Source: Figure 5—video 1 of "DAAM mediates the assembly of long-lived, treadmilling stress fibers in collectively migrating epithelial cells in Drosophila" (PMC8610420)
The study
The authors film the basal surface of the follicular epithelium in dissected, cultured Drosophila egg chambers. At early stages these cells migrate collectively along the basement membrane. The authors study the stress fibers (actomyosin bundles) at this surface and their integrin-based adhesions.

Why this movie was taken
It is part of the tests of how stress fibers relate to cell migration. The egg chamber (stage 7) was treated with CK-666 (1.5 mM in the methods), an inhibitor of the Arp2/3 complex, used here as a means of blocking migration. One follicle cell is shown. Magenta is MRLC-mCherry (myosin regulatory light chain), marking stress fibers; cyan is endogenously tagged Paxillin-GFP, marking adhesions. Single-plane near-TIRF imaging near the basal surface, one frame every 10 s; the image was rotated 25 degrees. There is one image panel at left; the black area at right holds the labels and clock. The clock gives minutes after CK-666 addition, from 6 to 44 min. Scale bar 2 µm.

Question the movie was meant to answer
What happens, if anything, to the distribution of adhesions and myosin along stress fibers after CK-666 is added, and over what time?

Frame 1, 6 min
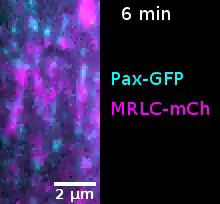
The basal cortex of one follicle cell grips the basement membrane through integrin-based adhesions, where Paxillin is recruited, and pulls on them through parallel stress fibers of actin and myosin II. MRLC marks the contractile part of these bundles. Around stage 7, follicle cells crawl together around the egg chamber. Arp2/3-driven branched actin pushes out leading-edge protrusions, new adhesions form near the front, older ones are released toward the rear, and the stress fibers lie along the direction of travel. CK-666 removes the protrusive input, so the experiment asks whether adhesions and myosin keep their arrangement once the cell stops advancing.

Six minutes into treatment, the bundles still look aligned and only partly segregated. MRLC forms patchy streaks several micrometres long, all running along one axis. Paxillin sits as small patches near both ends of the cell region and also partway along the bundles. Some streaks have a Paxillin-rich tip that grades into myosin, as expected where a fiber is anchored, and elsewhere the two signals overlap.

This is probably close to the migrating arrangement, but there is no pre-drug frame, so early drug effects cannot be excluded. One frame also cannot show whether the cell is still moving or which end leads.

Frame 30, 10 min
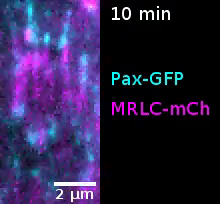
The cell is pulling its contractile machinery inward from both ends, and this separates attachment sites from myosin: Paxillin builds up at the bundle ends while MRLC withdraws toward the middle. At one end, small Paxillin patches have grown into brighter streaks along the bundle axis, with MRLC just inward of them. At the opposite end, the clearest bundle has carried a Paxillin-rich cap since about 8 min, its myosin tip having drawn back by close to 1 µm. A pair of adhesions gathers beside it around 9–10 min, still partly overlapping myosin, while patches farther out fade.

Myosin moves inward at roughly 0.1–0.15 µm/min at each end and Paxillin at about half that, so fibers slip past or drag their anchors. Opposed motion at the two ends cannot be migration or drift of the whole cell. Adhesions typically enlarge under pull; with Arp2/3 inhibited, contraction no longer balanced by protrusion is a likely cause. The motion is already under way when recording resumes, so its link to the drug is a guess.

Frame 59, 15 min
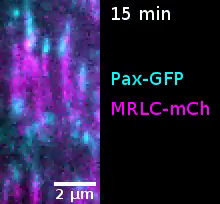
The cell keeps its attachments at both ends but draws them toward each other, while its contractile bundles become more continuous between them. At the end with the elongated adhesions, the largest streak and the small dot beside it have each slid about 0.4–0.5 µm inward in five minutes, and the dot has lengthened along the bundle axis. MRLC starts just inward of these anchors and runs toward the opposite end, most clearly as a long streak behind one large adhesion. This fits stress fibers strengthening between anchors that hold yet slip under tension.

The opposite end also slides inward. One bundle keeps its Paxillin cap as the cap moves toward the cell middle. The neighbouring pair, bridged by myosin around 11 min, becomes more Paxillin-rich by 13–14 min as that myosin moves on inward, then dims and spreads by 15 min.

Sliding toward each other is not how an advancing cell should behave, and there is no shift of the whole cell, so stalled migration is likely. Beyond a dim gap, a myosin streak with a Paxillin tip appears, probably a neighbouring cell's fiber.

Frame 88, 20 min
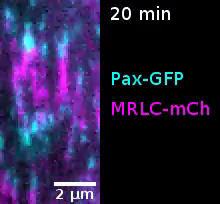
The cell is now sorting into the adhesion–myosin–adhesion layout of a stress fiber anchored at both ends, and its anchors are converging as it does so. At the end with the elongated adhesions, the largest anchor shortens from a thin streak into a compact, Paxillin-rich plaque while sliding another half micrometre inward, and MRLC now begins sharply at its inner edge, where the two overlapped before. Its neighbour barely moves while the myosin behind it condenses into a narrow, intense bundle by 19–20 min, probably as filaments concentrate along a loaded fiber.

At the opposite end, the adhesion group that dimmed at 15 min recovers and consolidates into a Paxillin-rich band. The cap on the adjacent bundle thins as it slides toward the cell middle, and Paxillin strengthens farther outward. The largest anchor and this cap, about 4 µm apart at 11 min, are now about 2.6 µm apart, as expected if myosin shortens the material between them. The small middle adhesion also slides and weakens.

Approach from both ends without net advance fits a stalled, still contracting cell, though without an untreated comparison in this movie the link to CK-666 stays inferential.

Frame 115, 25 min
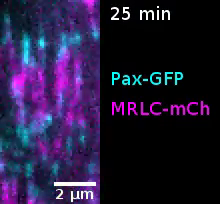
The cell keeps its anchor-to-anchor layout but keeps drawing it inward and replacing parts of it, so its fibers have not reached a fixed state. The largest anchor stretches from a compact plaque back into a thin streak along the fiber axis, its inner edge moving about 0.6 µm toward the cell middle while its outer edge lags. That fits an adhesion drawn out under load. Its myosin gathers into a dense focus by about 22 min, which then itself moves inward by about 0.3 µm, leaving MRLC weaker next to the anchor.

The original middle adhesion does not persist: it slides inward and fades, while a second adhesion that appeared outward of it around 19–20 min slides in behind, briefly joins it, and becomes the bright one by 25 min. The neighbouring bundle broadens and loses its intense core, and the small Paxillin patch at its inner end is an adhesion that has moved in from the opposite end over several minutes.

The opposite end's Paxillin band dims again. Beyond it, myosin streaks appear from about 22 min and move inward, either newly assembled fiber ends or a neighbour's. Old anchors thus slide in and weaken as others form outside them.

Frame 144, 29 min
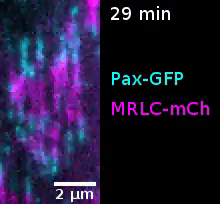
The cell keeps remodelling both ends, and its adhesion–myosin–adhesion layout now extends past the old boundary at the less settled end. There the Paxillin band breaks up into weaker patches by 26 min, while MRLC strengthens beyond it and Paxillin gathers beyond that myosin, forming a small cap by 29 min. The myosin streaks keep moving inward, away from this outer Paxillin, so new contractile material may be added near the newer adhesions and pulled toward the middle; an overlapping neighbour's fiber remains possible. The bundles on the far side from the largest anchor fit anchoring at both ends better, with Paxillin streaks strengthening at their opposite tips by 28 min.

At the other end, the largest anchor dims while its inner part extends inward and turns sideways, and the middle adhesion lengthens and weakens, suggesting adhesions reshaped under load. A mixed Paxillin and MRLC streak appears beyond the adjacent bundles around 28–29 min, perhaps a protrusion or a neighbour.

The inner Paxillin patch fades over these minutes as it nears the cell middle, the same fate as other adhesions that have slid inward.

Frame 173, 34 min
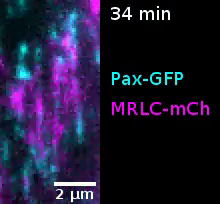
The cell is resolving its mixed Paxillin–myosin zones into clearer contractile segments with adhesions at their ends. The streak beyond the bundles adjacent to the largest anchor has persisted, and from about 32 min MRLC builds up in its inner part and moves inward while Paxillin keeps the outer tip. It now joins the bundle behind it, so this fiber may have gained a new outer anchor. Arp2/3-independent protrusion or incomplete inhibition could allow that; Ena-dependent filopodia exist at the front of these cells (PMC9576270). A neighbour's overlapping fiber remains possible.

The largest anchor pulls apart, its connecting neck thinning until an outer spot and a compact inner plaque remain at 34 min. Its dense myosin focus moves inward by half a micrometre, consistent with contraction dividing the adhesion, while the middle adhesion fades.

At the opposite end, MRLC now runs through the former Paxillin band almost to adhesions farther out, as further streaks arise near those adhesions and move inward. Of the far-side tip adhesions, one strengthens and begins to slide inward while its neighbour disappears, so segregation proceeds through continued turnover.

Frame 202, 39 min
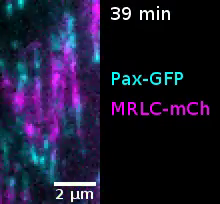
The cell now separates adhesion from myosin clearly at the two ends of its fibers, with contractile segments between them. At the less settled end, the mixed zone resolves: Paxillin sharpens into several discrete adhesions from about 36 min, and MRLC concentrates into two dense foci just inward of them from about 37 min. One neighbouring streak stays mixed. The myosin that reached outward at 34 min has been drawn back toward the middle, while the outermost Paxillin moves much less, and that difference is what separates them.

On the far side, MRLC gathers from a diffuse patch into a narrow, continuous bundle by 36–37 min, linking the newer outer anchor to the far-side tip adhesion about 5 µm away. That tip adhesion slides about 0.7 µm inward during these five minutes, and at the other end myosin begins farther inward as Paxillin occupies more of the outer end, so this fiber is probably shortening from both sides.

The largest anchor keeps sliding and weakening: its outer spot fades, its plaque dims, and its myosin focus becomes smaller. Probably that fiber is losing load as others take it up. Convergence of both ends without net advance fits stalled migration.

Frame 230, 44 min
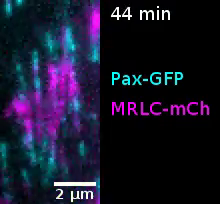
The cell ends the recording with myosin gathered centrally and Paxillin toward both ends of its fibers, the pattern expected of contractile bundles anchored at each end. In the bundles under the newer outer anchor, MRLC condenses by about 41 min into a dense block with a sharp outer edge. That edge then shifts inward by roughly half a micrometre, the outer Paxillin retracts similarly, and the far-side tip adhesion moves in from the opposite direction. Contraction shortening these fibers explains this better than movement of the whole cell.

Anchors still turn over. The middle adhesion lengthens into a strong streak, while the largest anchor fades after about 40 min, having slid some 3 µm inward since 11 min. Its myosin focus nevertheless grows and broadens, which weakens my suggestion that this fiber was losing load.

At the less settled end, the discrete adhesions and the two myosin foci blur again, so their sharpness at 39 min was temporary.

Segregation has thus emerged over tens of minutes, as myosin moves inward faster than the adhesions. Sliding at both ends fits loss of front–rear asymmetry in a stalled cell, but one treated cell cannot establish that CK-666 caused it.

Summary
Stress fibers let the basal surface of a follicle cell pull on the basement membrane: myosin II contracts the bundles, and integrin adhesions containing Paxillin anchor them. At 6 min, MRLC and Paxillin overlap in many places and small adhesions lie partway along the bundles. From then on both ends move toward the cell middle. Myosin travels inward at roughly 0.1–0.15 µm/min, slowing later at the less settled end, and adhesions follow at about half that speed or less, so Paxillin is left at the ends and myosin collects between them. By 10–15 min Paxillin streaks mark both ends. The largest anchor slides about 3 µm inward between 11 and 44 min, stretching, dividing and finally fading. Adhesions at the opposite end slide the other way, for example a tip adhesion by about 1.5 µm after 25 min. Newer adhesions appear outside the old ones, at the less settled end from about 22 min and beside the largest anchor from about 29 min. Overlap returns around 32 min, then falls again by 39 min. The layout is therefore reached through inward sliding and replacement of adhesions, not by freezing in place.

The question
The movie answers this partly. Paxillin shifts from a scattered, overlapping pattern toward the fiber ends, leaving myosin between them. The share of Paxillin lying on the most myosin-rich quarter of the area falls from about a third at 6–7 min to a fifth by 20 min and about an eighth at 39–44 min, with a rebound around 32 min. It takes tens of minutes and stays incomplete. In the paper's movie of untreated migrating cells, the cell I measured advances about 0.25 µm/min; front and middle adhesions stay nearly fixed while rear ones slide forward at 0.1–0.2 µm/min. Here adhesions slide inward at both ends, as if each had become a rear, and the myosin centre shifts only about 1 µm in 38 min. CK-666 makes this epithelium non-migratory and almost non-protrusive (PMC9576270), so this fits a stalled cell that has lost front–rear asymmetry. It is not complete: late adhesion sliding is slower at the less settled end. There is no pre-drug frame, only one treated cell, and slow drift remains possible. The diffuse MRLC signal falls over time, probably in part by bleaching, so positions are safer evidence than brightness.

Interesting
1. Myosin moves inward faster than the adhesions at both ends. Fibers may slip past their anchors, or adhesions may grip the matrix less firmly; in mammalian epithelial cells, mature adhesions make large movements against the matrix when Arp2/3 is inhibited (PMC4072770). Confidence: high for the motion, low for the cause. Test: add a ROCK inhibitor during CK-666 treatment and measure both speeds.

2. The largest anchor fades after 40 min while its myosin focus grows. The focus may be held by other links, or the fiber may be collapsing as its anchor weakens. Confidence: moderate for the change, low for the cause. Test: laser-cut the fiber and measure recoil, with vinculin as a load-sensitive marker.

3. An outer anchor joins a myosin bundle at 29–34 min despite Arp2/3 inhibition. Formin- or Ena-driven protrusion could build it, or it could be a neighbour's fiber or incomplete inhibition. Confidence: low. Test: label single cells mosaically with a membrane marker, and deplete Ena or formins during CK-666 treatment.

